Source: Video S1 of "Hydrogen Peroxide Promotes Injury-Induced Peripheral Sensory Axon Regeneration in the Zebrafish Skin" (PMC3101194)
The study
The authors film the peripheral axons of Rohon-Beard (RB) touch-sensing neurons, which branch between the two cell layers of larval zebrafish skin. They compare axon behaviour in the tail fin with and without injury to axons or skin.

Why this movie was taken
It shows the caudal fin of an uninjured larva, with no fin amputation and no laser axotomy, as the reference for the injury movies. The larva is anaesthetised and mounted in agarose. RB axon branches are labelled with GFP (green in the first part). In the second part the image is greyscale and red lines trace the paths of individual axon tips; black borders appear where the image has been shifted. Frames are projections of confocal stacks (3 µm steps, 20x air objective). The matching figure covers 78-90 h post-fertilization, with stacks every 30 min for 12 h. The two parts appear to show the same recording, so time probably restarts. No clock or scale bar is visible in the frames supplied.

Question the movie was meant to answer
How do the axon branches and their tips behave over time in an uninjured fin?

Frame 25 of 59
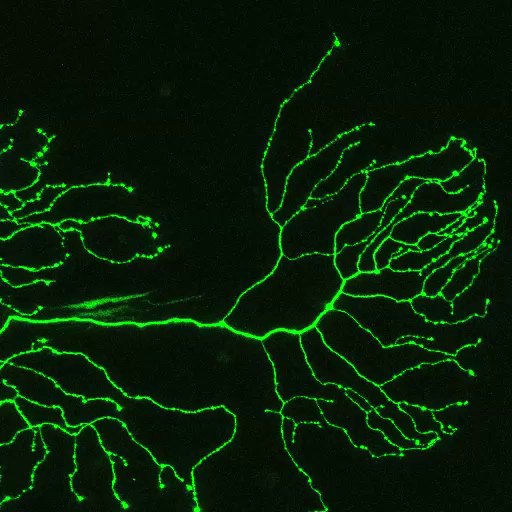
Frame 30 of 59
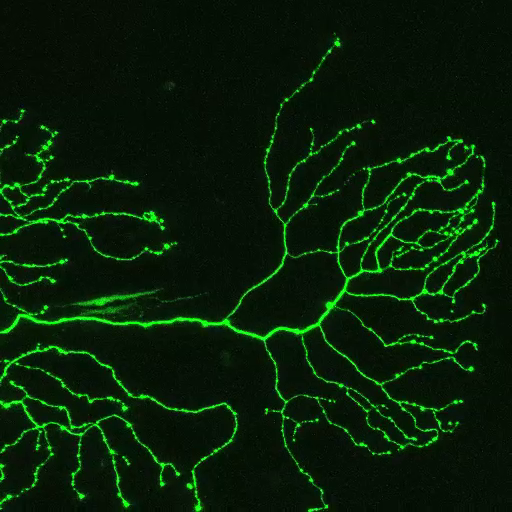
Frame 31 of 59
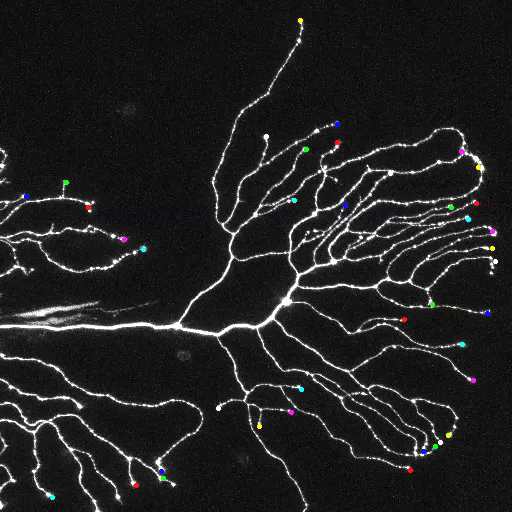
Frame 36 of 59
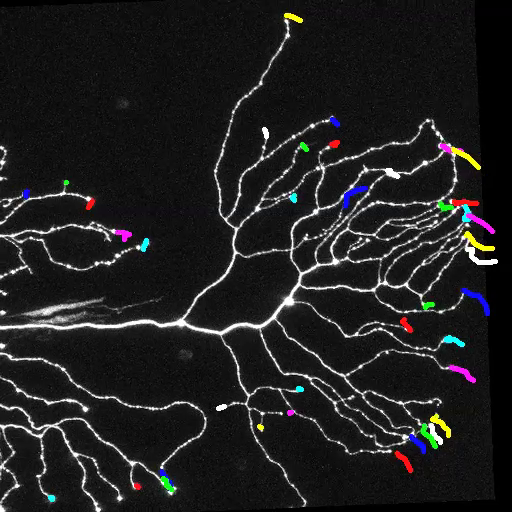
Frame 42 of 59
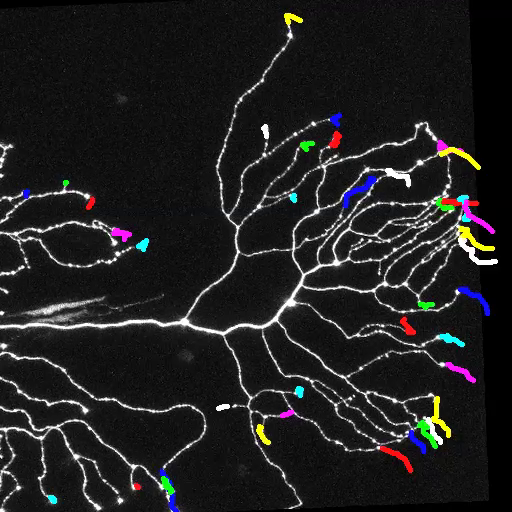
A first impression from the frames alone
A healthy-looking terminal fragments in place without injury. A continuous terminal becomes a row of separate pieces over a few frames (about 23-25, repeated at 47-49). Its outermost bead stays near the old tip position, and the parent branch remains intact. Retraction would pull the tip in first. This looks like compartment-restricted degeneration of one terminal in a nominally uninjured fin, so a baseline based on tip tracks would miss it. Pruning, light damage and mechanical stress are all possible. A thread too thin to resolve could still join the beads.

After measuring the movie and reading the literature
Two uncut touch-nerve endings crumble in place
In one uninjured larval zebrafish tail, two neighbouring touch-nerve endings broke into pieces and vanished, one within about an hour and one over several hours, while the nerve branch beside each stayed whole.

The cause of this event was not tested and cannot be from this movie: there is no light-dose comparison, marker or second uninjured fin. What can be said is that two of the touch-nerve endings in this one uninjured fin fell apart where they lay.

The terminal the first reader noted is real. It runs about 50 µm (estimated) off a branch in the anterior ventral arbor. It was nearly continuous, with a few short dim stretches, for over five hours, became increasingly beaded from frame 19, and between frames 22 and 23 lost more than half of its fluorescence. The one middle bead tracked stayed within about 1.2 pixels while fading, and a remnant sat at the old tip until it vanished. The parent branch never developed a gap. Retraction would be expected to pull the tip in first. The parent dimmed by about 13% for one frame and recovered, and a neighbour kept its brightness, so focus or bleaching does not explain a permanent loss. The later frames cited as a repeat are the same recording in grey.

A second terminal on an adjacent branch was whole at frame 18, gapped at 19, debris at 20 and nearly gone at 21, while its sibling branch persisted, although more beaded. Its beads were not tracked.

In three movies with laser-severed branches, these broke into beads and disappeared, so the form matches degeneration of cut axons. Against generality, none of five other movies showed a clear spontaneous case on uncut branches. That check was by eye, two were too dense to judge, and none was a fully uninjured fin.

Seen: in-place fragmentation of two uncut terminals. Untested: that it is regulated pruning. Rising beading elsewhere and two neighbours failing within about two hours keep imaging stress or a local skin problem open. A faint object near one junction is unidentified.

The paper calls this recording minimal growth and retraction and shows 1, 3 and 12 h. I opened Fig 1 only; Fig 3, which replots the uninjured baseline, was read through its legend and text. Neither lost terminal carries a trace, though the second starts at the frame edge. The reader was right that the displayed tip tracks miss this; an effect on the paper's averages was not shown.

The process is not new in kind. The nearest paper I opened reports local degeneration of regenerating trigeminal skin axons. A closer 2010 paper links Wallerian degeneration to developmental pruning by its title but could not be opened. What is left as new is the uncut Rohon-Beard case: two terminals, one fin.

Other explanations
1. Retraction through an unresolved thread, about 5%. Against: A's tracked bead stays within about 1.2 px, the distal remnant outlasts parts of the shaft, and GFP does not build up in the stub. For: not resolvable at this magnification, and B was sampled in only two breakdown frames.
2. Focus, drift or bleaching artefact, about 2%. For: a small, one-frame dip in the parent at frame 23. Against: the parent recovers, a neighbour keeps its brightness, and neither terminal returns.
3. Photodamage, mechanical stress or a local skin lesion as the trigger, not excluded. For: beading also rises in B's sibling and, by eye, elsewhere late in the movie; two adjacent terminals fail within about 2 h. Against: by eye most terminals under the same light survive, and no clear case was seen in the uncut arbors of S2 and S6.
4. A phagocyte acting first. A faint blob lies near the junction of A; its identity is unknown and contact with the fragmenting shaft was not seen. Untested.
5. Injury before filming, unlikely. Both terminals look continuous for the first 5-6 h, whereas cut trigeminal branches were cleared within 3 h (PMC2805760).

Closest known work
Nearest paper opened: PMC2805760. At 78 hpf, 2 of 6 regenerating trigeminal axons that re-entered old territory 'degenerated locally'. Same: local loss in larval zebrafish skin. Differs: after axotomy, trigeminal. Left as new: two uncut Rohon-Beard terminals in one fin.
Nearest paper overall, not opened: PMC2976282 (Martin et al. 2010), not in the open collection. Its title, seen in citing papers, says Wallerian degeneration of zebrafish trigeminal skin axons is required for regeneration and developmental pruning. If its pruning events look like these, little is new beyond the neuron type.
PMC7957880 (opened): summarises that study's lag, fragmentation and clearance phases after cutting.
PMC3780720 (opened): cites it for shared mechanisms of pruning and damaged-axon removal; lateral-line axotomy.
PMC10110399 (opened): uptake of axon debris in adult skin after injury.

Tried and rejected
A first profile with a wide maximum filter hid the gaps and was replaced by per-frame path tracing. After B is lost its traced path detours onto other branches, so its later path values are not used. Automatic counting of isolated blobs flagged many ordinary beaded segments and was not used as an event count. An early view of the posterior ventral branch was the wrong region. A gap opening between two branches at right (frames 25-30) looks like retraction from a contact and was not counted. Late box values near x154 belong to a neighbouring branch. My earlier wording about a rate and about 'neighbouring pairs' is withdrawn: there is one pair in one fin and no denominator.

